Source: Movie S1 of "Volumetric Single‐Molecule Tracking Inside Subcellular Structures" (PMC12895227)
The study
The authors combine single-molecule light-field microscopy with widefield Fourier light-field microscopy, so that single molecules can be tracked in 3D in living cells and sorted by position relative to an organelle volume captured at the same time.

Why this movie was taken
It illustrates the tracking experiment in living CHO-K1 cells expressing disease-associated Z-α1-antitrypsin fused to mEmerald (cyan; marks endoplasmic reticulum (ER) inclusions) and the soluble ER chaperone calreticulin fused to HaloTag, labelled with PA-JF646 (red; single molecules). Left: light-field image, in which a seven-lens array shows the same volume as seven perspective views, not seven cells; scale bar 20 µm. Right: 3D reconstruction, with the Z-α1-antitrypsin volume as a teal surface and calreticulin trajectories as coloured lines; scale bar 5 µm. The track colour code is not stated. Exposure was 20 ms per frame; no clock is printed and playback speed is not given. The paper averaged 2000 frames to reconstruct the Z-α1-antitrypsin volume.

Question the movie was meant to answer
Where are single calreticulin molecules relative to the ER inclusions, and how do they move inside and outside them?

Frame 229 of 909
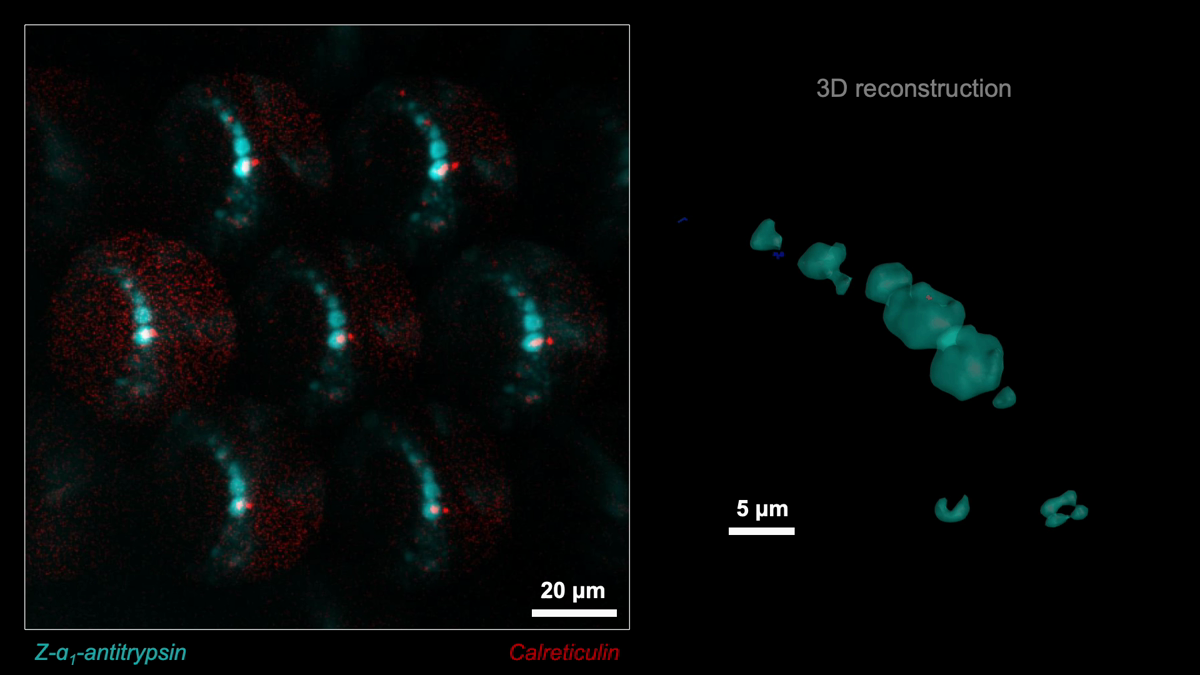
This CHO-K1 cell is storing misfolded Z-α1-antitrypsin in swollen ER compartments, while the chaperone calreticulin moves through the same ER system. α1-antitrypsin is normally folded in the ER and secreted; calreticulin binds its immature sugar chains and retains it until folded. From other work, the Z mutation lets molecules link into polymers that fill ER inclusions, and in CHO-K1 cells calreticulin recovers slowly after bleaching in inclusions whose polymer has become immobile, apparently because the matrix confines it (PMC8993113). The experiment asks whether single calreticulin molecules enter these inclusions, and whether they move differently there than in the surrounding ER.

Here the inclusions are already well developed. Z-α1-antitrypsin fills a curved chain of bodies, the largest roughly 5–6 µm across; the chain may curve around the nucleus, which is unlabelled. Beyond the largest body, dim granular Z-α1-antitrypsin extends to fainter puncta, but most of it falls below the threshold of the drawn surface. Gaps in that surface therefore do not prove separation, although many CHO inclusions are physically separate and exchange cargo by vesicles (PMC5102109).

Calreticulin is being detected both at and away from the inclusions. Strong signal sits on the brightest inclusion, with a separate spot just beside it, repeated across the seven perspectives as real emitters should be. In the reconstruction, one compact track overlaps a large inclusion, another lies just outside a small one, and a third lies farther away, probably in ordinary ER. One frame cannot yet show whether any of them is confined.

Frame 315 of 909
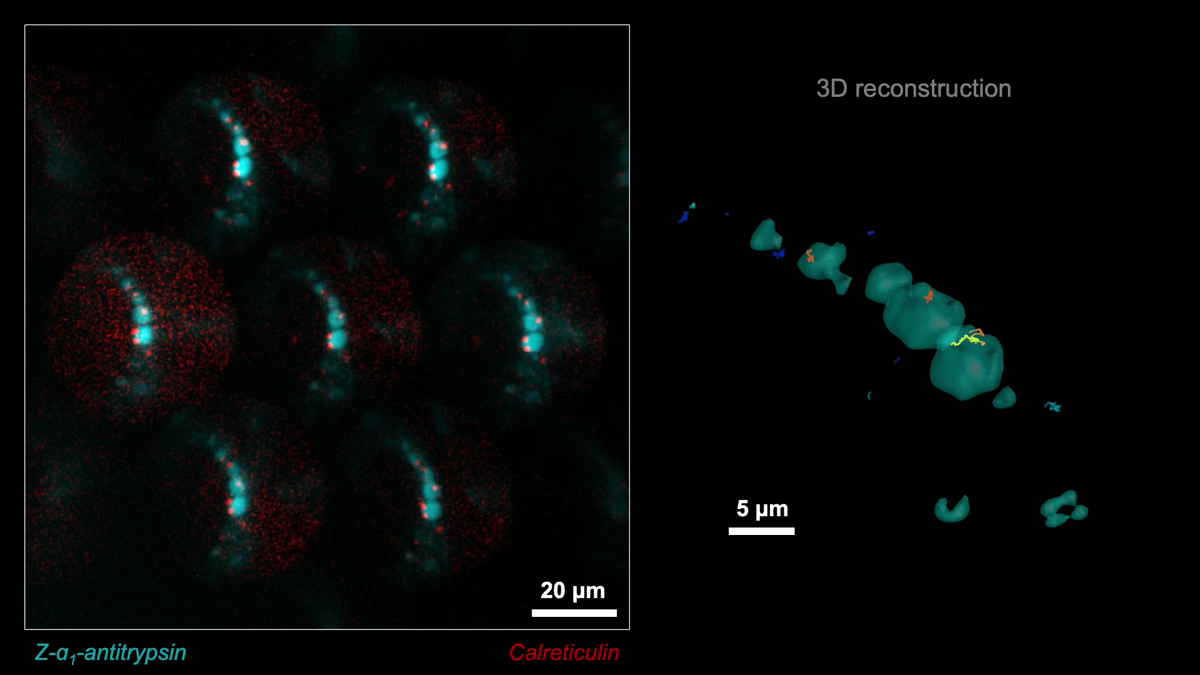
Calreticulin is sampling both the inclusions and their surroundings, and its paths over the inclusions are not all alike. The track over one large inclusion gained steps but stayed within about 1 µm, as expected if dense polymer confines the chaperone. At the junction with the neighbouring large inclusion, though, a path lengthened to about 2.6 µm, suggesting that some calreticulin remains mobile there, either within the matrix or in ER wrapped around it. The drawn view cannot separate those two.

Away from the inclusions, several new tracks are short or compact too, so compactness alone does not show trapping. Track length also depends on how long the dye lasts. Two molecules had just begun tracks inside the curve of the chain, and raw calreticulin spots appeared several times even farther inside it, consistent with ER above or below the nucleus, if that is what lies there.

Calreticulin signal on the largest inclusions faded and returned several times, probably through sparse photoactivation and bleaching rather than mass exit and re-entry. Spots also recurred just beyond the largest body, over its dim granular neighbourhood. The inclusions themselves did not visibly rearrange.

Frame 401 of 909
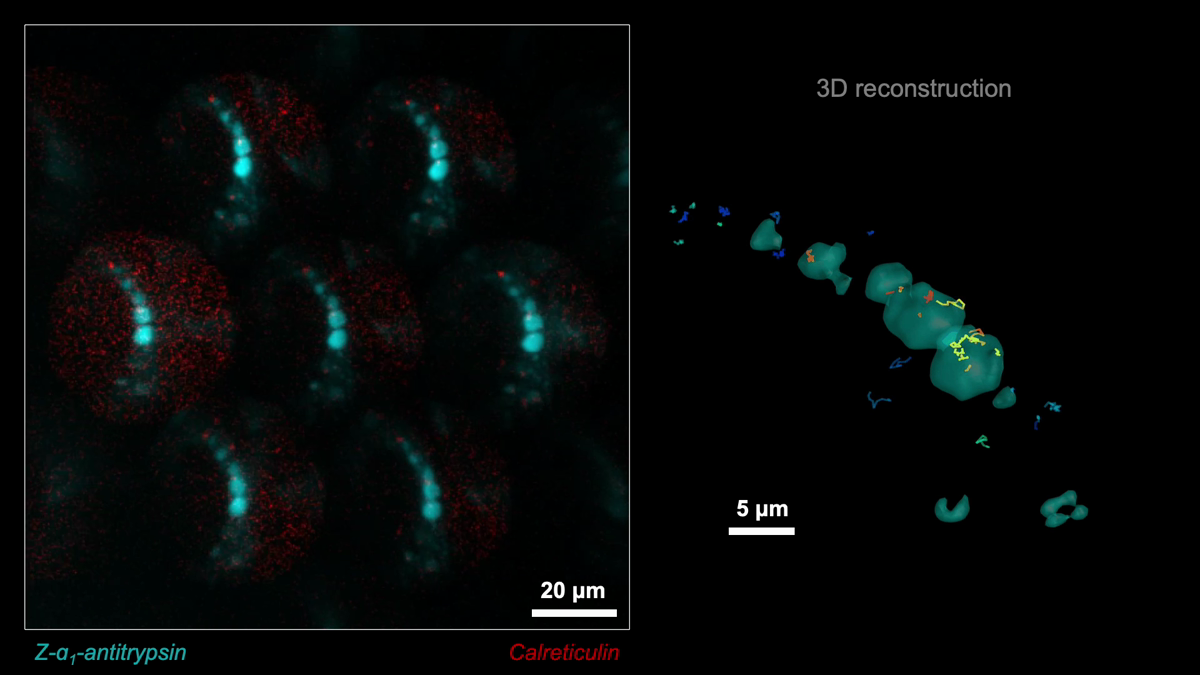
Calreticulin keeps reaching the Z-α1-antitrypsin inclusions, and some molecules there clearly move rather than sit still. A new path runs about 2 µm along the edge of one large inclusion, partly beyond its surface in this view. Several more gather over the largest body. Edge-following motion would fit chaperone travelling in a looser margin or in surrounding ER, while paths over the body could also lie in front of or behind it.

Off the chain, two molecules that were barely tracked before each extended early to just under 2 µm, then gained nothing further. So mobility outside varies too, and this sample does not yet show slower motion inside. Other short tracks appeared beyond the chain's thin end, where raw calreticulin spots also began to recur, and in the zone between the largest body and the peripheral puncta, where dim granular Z-α1-antitrypsin marks ER that the surface leaves out.

Signal on the big inclusions dropped out for a while, then came back in separate bursts, several at the concave edges of the two largest bodies. Dye bleaching and fresh activation explain that more simply than departure and return. The inclusions held their arrangement, so the chaperone samples a nearly static store.

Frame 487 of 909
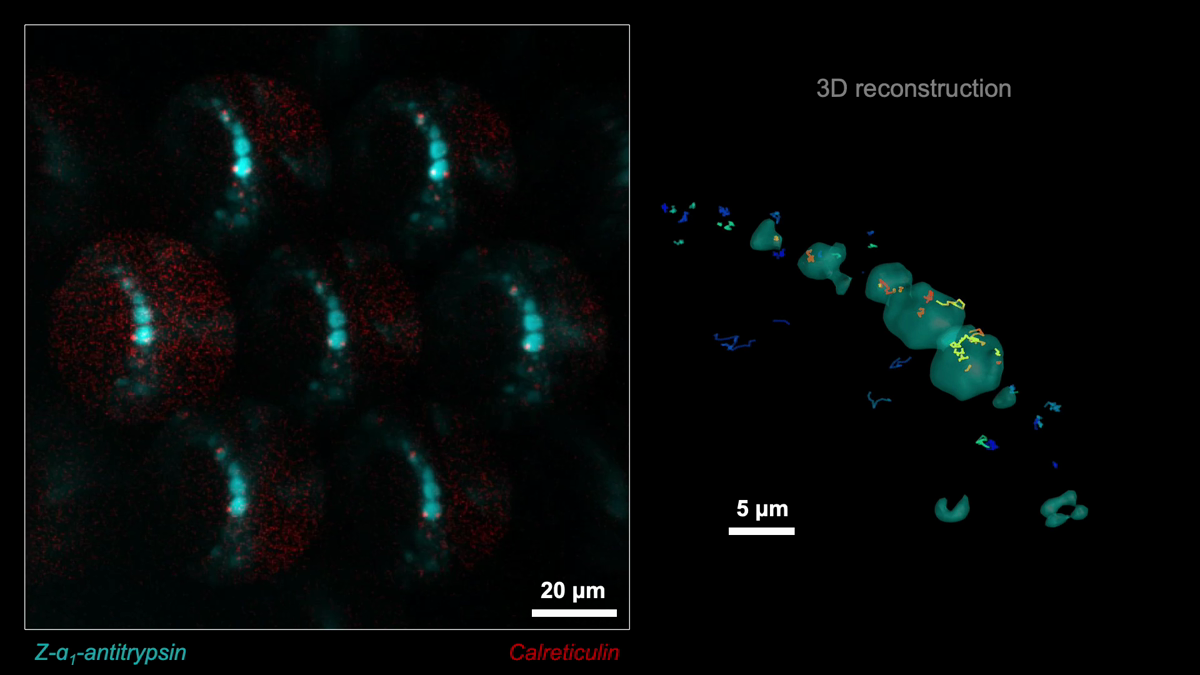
Calreticulin makes its widest excursion so far away from the store: inside the curve of the inclusion chain, a new path grows to about 3.3 µm across. A bright raw spot also held its place for several frames about 5 µm inside the chain. It shifts strongly against the inclusions between the seven perspectives, so it lies at a different depth from them, as ER above or below a nucleus would. The wide path spans no less than the longest one at the large-inclusion junction, so the two sites do not yet separate free from hindered motion.

The largest body meanwhile gave strong, repeated calreticulin signal, first over its centre, then at its edges. Those spots barely shift against the body between perspectives, so they sit close to its own depth, which favours chaperone in or on the inclusion rather than in ER far above or below. Few tracks were added there despite this, so track growth does not count molecules.

Over the smallest of the three large bodies, tracks gained steps but stayed within about 2 µm. The slender inclusions near the chain's thin end also received calreticulin. Other short tracks appeared toward the peripheral puncta. Finished paths stay on display, so the map records accumulated visits, not simultaneous occupancy. The inclusions stayed put.

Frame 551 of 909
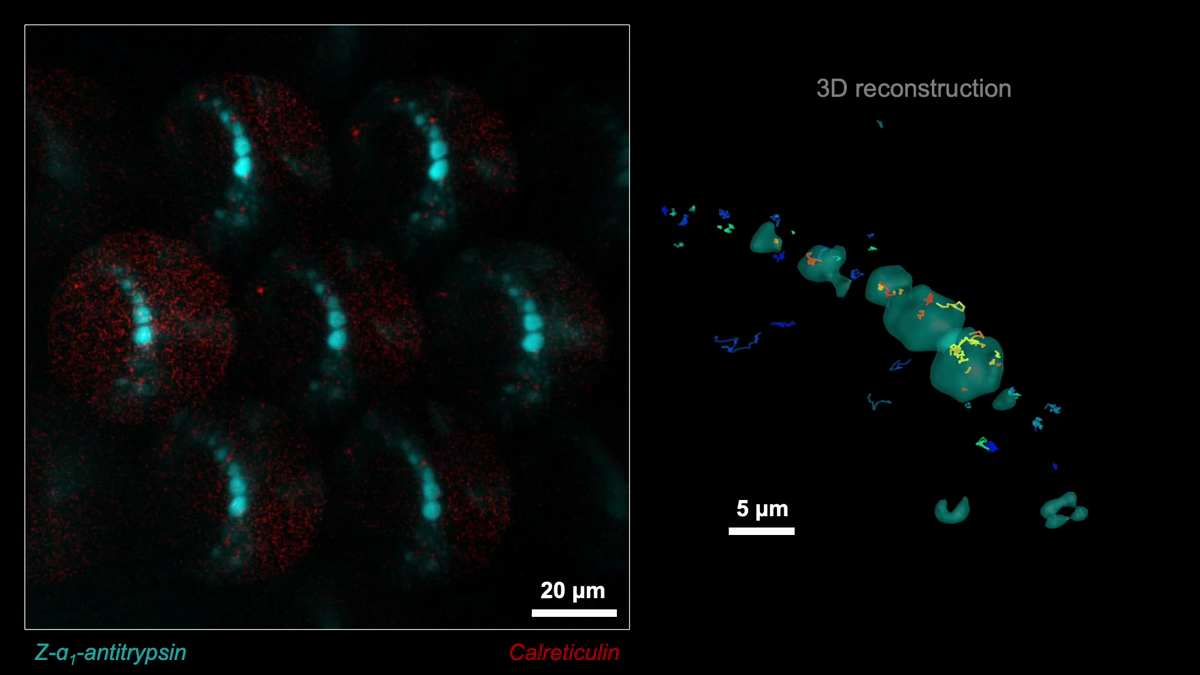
Calreticulin stays detectable at two inclusion sites for a run of frames. A spot at the concave edge of the largest body held its place before fading, and one slender inclusion stayed lit through much of the interval. One chaperone held by the matrix would look like this, but so would several molecules lighting up in turn. Elsewhere the visits were brief: the smallest large body flashed once, and signal over the neighbouring large body rose twice and vanished late. The drawn tracks do not keep step with raw spots, so the lack of a new track at such a burst says nothing about binding or release.

Over the largest body, the existing cluster became slightly denser and a small mark appeared near its lower margin, still consistent with restricted motion there. Inside the chain's curve, the wide path grew a little more, to nearly 4 µm, while another stayed within a strip under 2 µm long. The second could be a molecule shuttling along an ER tubule, showing that restricted-looking paths are not unique to inclusions.

A short track appeared roughly 10 µm off the chain's convex side, perhaps in peripheral ER or another cell, and a raw spot lit on the concave side. Those lie on opposite sides, so they are different molecules. The store itself held still.

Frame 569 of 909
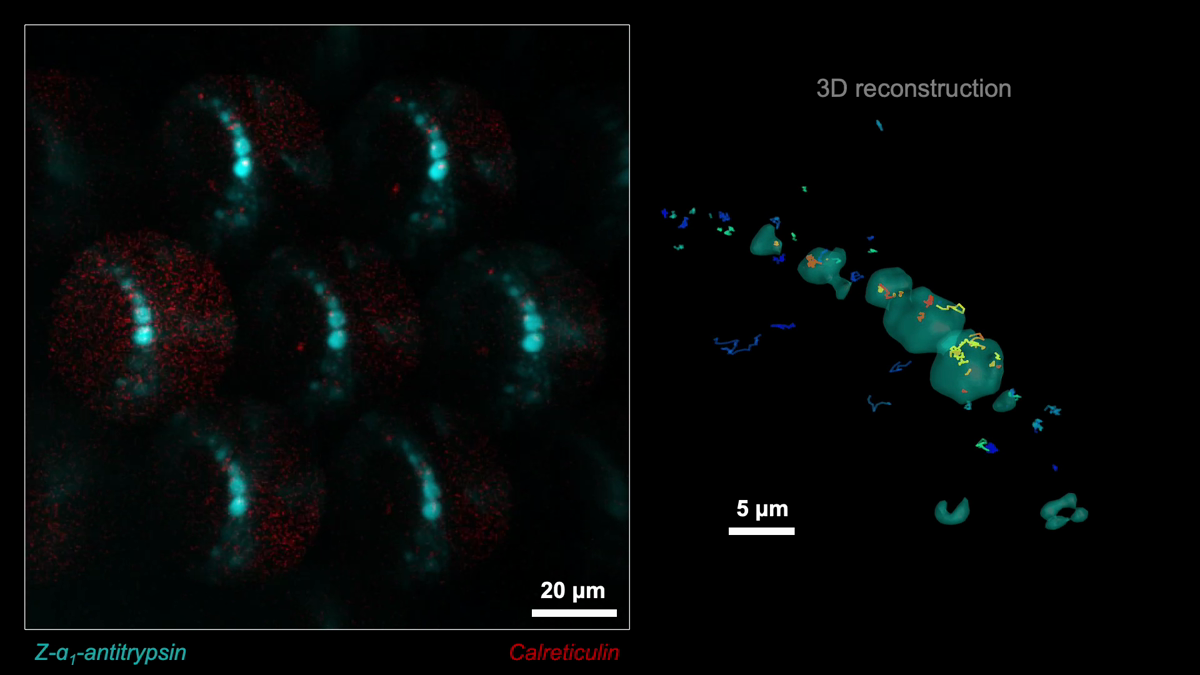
Calreticulin stays detectable at the margin of the Z-α1-antitrypsin store over several frames this time. A spot appeared on the convex side where the two largest bodies meet, brightened, dimmed, came back and was gone by the end, while signal rose over the neighbouring large body rather than the largest. That recurrence could be one chaperone held in the margin or several molecules lighting up in turn. A molecule passing from the margin into the neighbour is possible, but the two spots were lit together, so at least two molecules were involved.

Another spot showed briefly just beyond the largest body, over the dim granular Z-α1-antitrypsin there, and the smallest large body also lit up. A few short steps were added around the slender inclusions, while a new short track appeared about 5 µm off the chain's convex side. The far track there also grew, but stayed under about 1 µm.

On the concave side, the isolated raw spot faded, and another appeared within the curve at the end. Brief, scattered emission like this is what sparse activation should give, so it does not measure how long a chaperone stays. The inclusions stayed fixed.

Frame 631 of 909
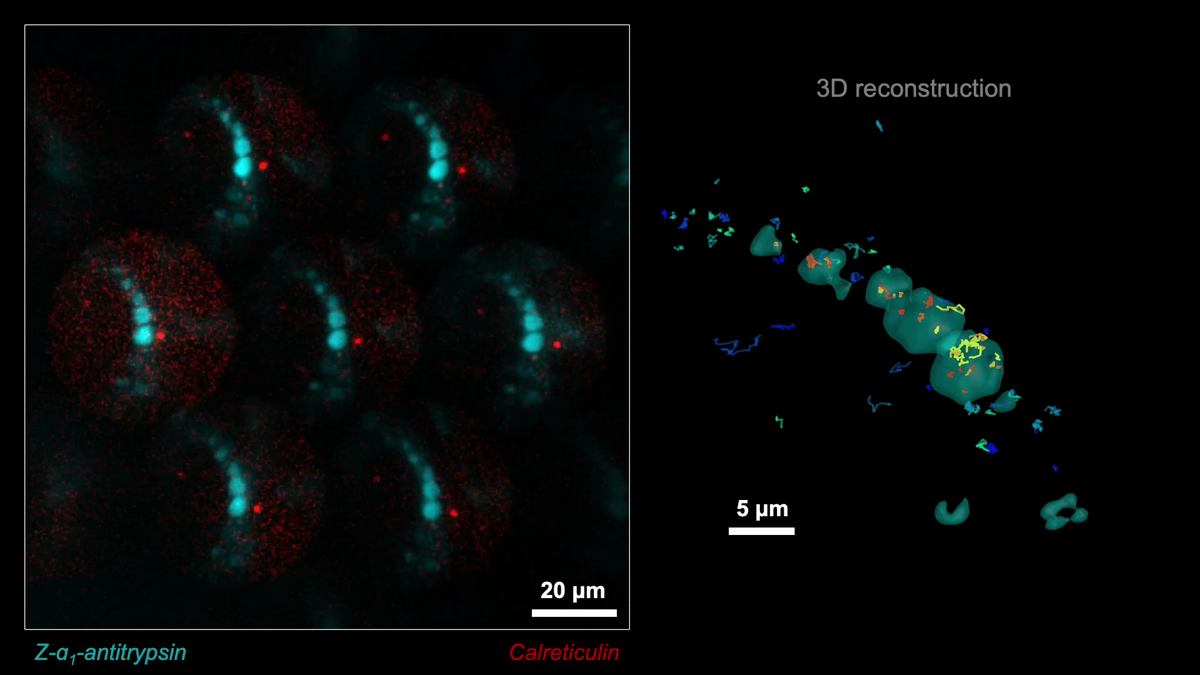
Calreticulin adds new visits to both the store and the ER around it, with the clearest buildup over the largest inclusion. Tracks there became denser, and short segments appeared toward its lower half, yet the main cluster still spans only about 3 µm. Repeated restricted paths fit confinement in a dense matrix, although overlapping paths from several molecules would look similar.

Just beyond that body, a compact cluster grew beside its small neighbouring inclusion, and calreticulin spots briefly appeared in the dim granular zone leading to the peripheral puncta. That supports ER holding a little Z-α1-antitrypsin past the drawn surface, whether continuous with the inclusions or separate from them. Another short track formed far inside the chain's curve, and raw spots lit there too, one of them fading slowly while keeping nearly the same place. A molecule so still outside the inclusions is either held by something else or is dye stuck nonspecifically.

At the end, a bright spot appeared a few micrometres beyond the convex edge of the largest body, outside the inclusion. It shifts only slightly against that body between the seven perspectives, so its depth is not very different. Neither escape nor approach can be inferred from it. The inclusions held still.

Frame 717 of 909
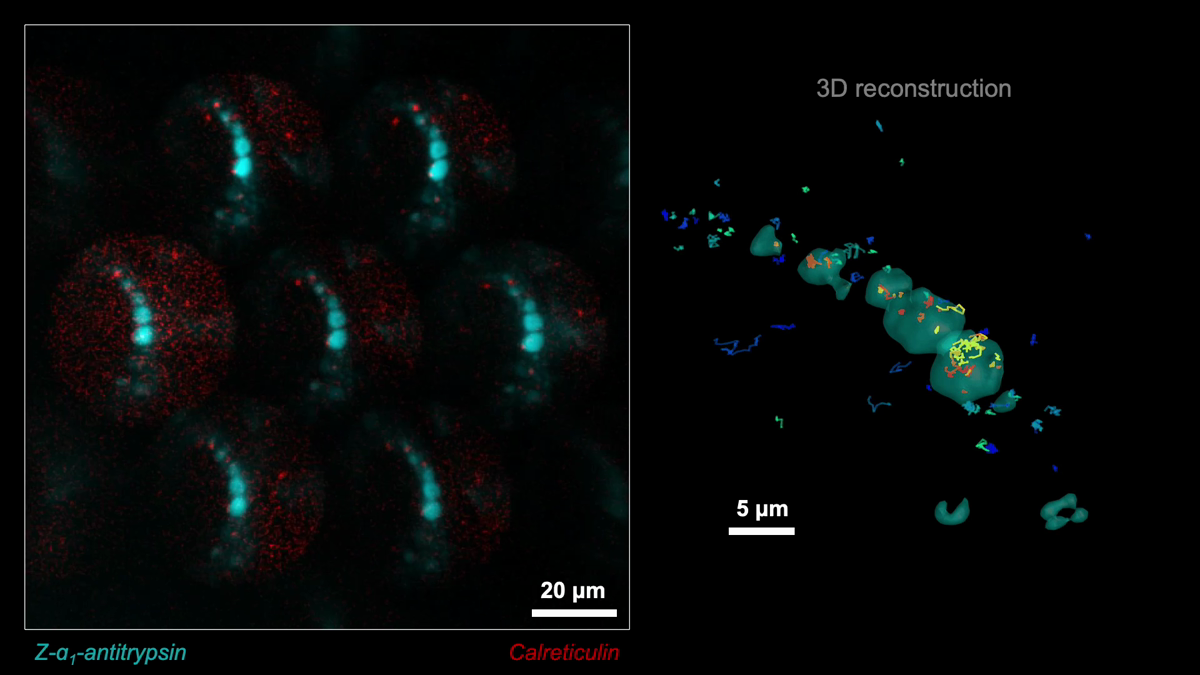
Calreticulin keeps adding short visits to the largest inclusion, where paths over the lower half have joined into a second patch about 2 µm wide beside the older cluster. This fits local movement in a confining matrix, though the drawn view still cannot rule out ER close above or below.

Raw signal flared on that body several times: first at its concave side, once at its convex margin, then strongly at the concave edge again shortly before the end. These recurrent edge visits fit chaperone in a looser outer layer or in ER wrapped around the body. The bright spot beside the body went out, came back once at almost the same place, then was lost. A new short track lies a few micrometres off the convex side, but I cannot tell whether the same molecule made it.

Within the curve, a bright spot held its place for many frames, then another recurred nearer the chain and also stayed put. The first lies at a clearly different depth from the inclusions, as ER above or below the nucleus would. Well outside the store, these may be slow chaperones or dye stuck nonspecifically, another reason not to equate immobility with polymer trapping. Late on, calreticulin lit the thin end and a spot beside it. Two more short tracks appeared far from the chain; the inclusions held still.

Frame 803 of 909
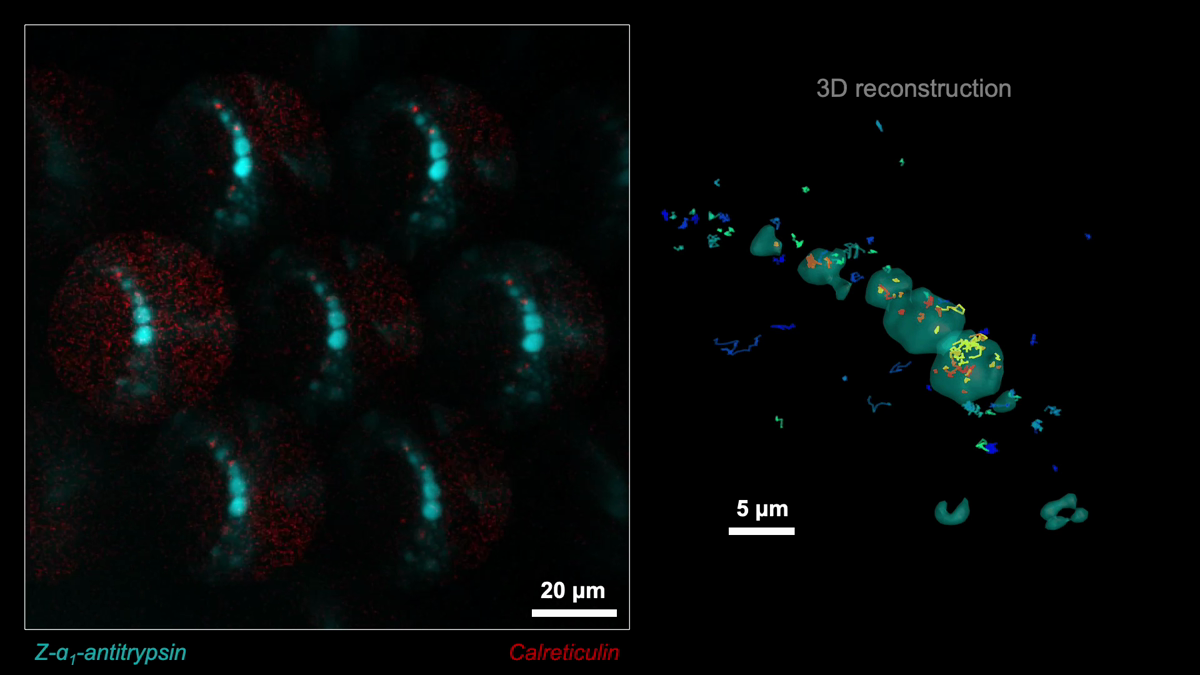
Calreticulin visits few new places over this interval. Short steps are added over the largest inclusion and the smallest of the three large bodies, but no long path forms, so the evidence for slowing inside the store is hardly stronger. Signal on the largest body flared in two groups and faded between; the neighbouring body flared early and the smallest large body midway, as with sparse, short-lived dye.

The thinnest inclusion behaved differently: calreticulin signal stayed on it, with flicker, through the whole interval. That could be a chaperone held in the inclusion or steady replacement by newly activated molecules. A spot just beside that end also held its place, then vanished: a nearly immobile molecule outside any drawn inclusion, or stuck dye, lost to bleaching or departure. Signal at the thin end twice looked stretched, probably two close molecules, or one moving quickly during exposure.

Off the store, a short track appeared between the two slender inclusions, and a tiny mark inside the curve. A bright raw spot near the concave side of the largest body looked close to it, but its shift between perspectives puts it at a different depth. Calreticulin spots then lit the dim granular zone toward the peripheral puncta. The inclusions did not rearrange.

